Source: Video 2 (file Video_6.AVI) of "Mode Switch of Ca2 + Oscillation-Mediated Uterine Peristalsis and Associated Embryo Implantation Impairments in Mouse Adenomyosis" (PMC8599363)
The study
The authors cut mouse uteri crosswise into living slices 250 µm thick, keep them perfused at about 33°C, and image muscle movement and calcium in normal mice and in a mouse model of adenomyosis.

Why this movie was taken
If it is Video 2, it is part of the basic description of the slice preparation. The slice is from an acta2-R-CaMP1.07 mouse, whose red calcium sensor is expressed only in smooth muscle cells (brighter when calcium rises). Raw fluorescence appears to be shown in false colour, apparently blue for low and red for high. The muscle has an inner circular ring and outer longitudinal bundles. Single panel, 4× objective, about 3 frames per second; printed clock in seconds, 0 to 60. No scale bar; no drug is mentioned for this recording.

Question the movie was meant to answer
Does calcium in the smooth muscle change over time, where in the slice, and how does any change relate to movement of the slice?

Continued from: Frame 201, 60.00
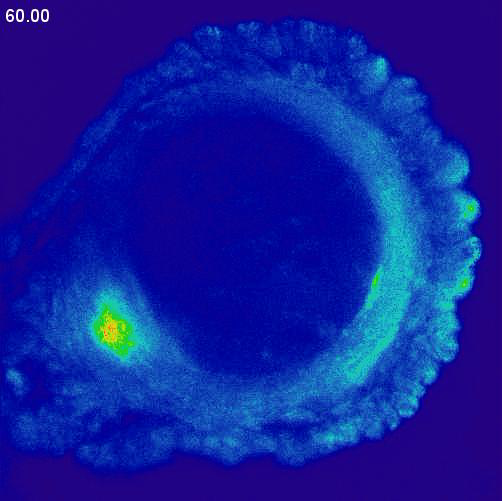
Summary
Uterine smooth muscle contracts when electrical excitation raises calcium; in other work, L-type entry, gap junctions and myosin phosphorylation link these steps. Here the muscle as a whole rested until about 16 s, then generated one burst of discharges lasting about 26 s, with no drug mentioned. A small patch at the outer edge of the circular layer gained calcium slowly from about 3.5 s, then fired first (16.2–16.5 s). R-CaMP spread from it along the ring within about a second, strongest in the arc opposite the steady focus. Firing repeated about every 0.6 s at first and then every 1.2–2.1 s, with the excitation now travelling the opposite way around the ring. It paused near 26 s, restarted within the arc at 28.5 s, paused again from about 33 s, and restarted in the upper ring near 38–39 s. Some longitudinal bundles joined later, near active ring, and often outlasted it. The wall moved about 0.6–0.9 s after each train's first calcium rise, and relaxation trailed the fall. Firing stopped near 42 s; calcium then declined slowly, and the muscle stayed quiet to 60 s.

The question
The movie answers most of the question clearly. Calcium in the smooth muscle changes over time: it is low at 0–15 s apart from the slow local rise, high in three trains of discharges between 16.5 and about 42 s, and near baseline in most of the ring by 60.0 s. The rise is largest in the circular arc opposite the focus (17.7, 29.1 and 41.1 s), weaker on the focus side, and patchy in the longitudinal bundles (19.8, 33.0 and 41.1 s). Movement follows calcium: at 16.8–17.1 s calcium is up with little or no movement, which is plain by 17.4 s. The muscle ring shortens by about 10% across its taller axis by 19.8 s. The link to movement is only partly answered, because the display saturates, shifting tissue itself alters raw fluorescence, and no force was recorded. Cause is not tested.

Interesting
1. The leading site moves. The patch beside the upper ring led at 16.5 s, the opposite arc at 28.5 s and a strand in the upper ring near 38–39 s. The first site gained calcium for more than 10 s before firing, as a slowly depolarising pacemaker might. Fairly sure of the shift and the slow rise, less of the origin, which may lie deeper. Test: faster imaging of both slice faces with voltage dye, and local cuts.

2. Excitation may circle the ring. At 22.8–24.0 s it passed from the upper ring down the focus-side wall, through the lower wall and back up the arc, and a similar order recurred at 41.4–42.3 s. Re-entry would explain repeated firing without a new pacemaker event each time. Sure of the direction over the upper ring, only moderately of a closed circuit. Test: faster frames, and one radial cut through the ring.

3. Neighbouring longitudinal bundles fire and recover separately, often after the ring (19.8, 33.0 and 41.1 s). Bundles may be coupled units driven through muscle bridges, which have been described in mouse and rat uterus (PMC7237439, PMC6046083). Timing is firm; the route is a guess. Test: separate the layers or block gap junctions, then trace bridges in three dimensions.

4. Recovery is incomplete. At 60.0 s the opposite arc is brighter than at 0.00, and the ring's lower wall still sits further inward. Slow calcium removal and residual tone could explain this, but so could slice displacement or changed tissue thickness; moderately sure. Test: longer recordings with a calcium-insensitive reference, force measurement and pump inhibitors.

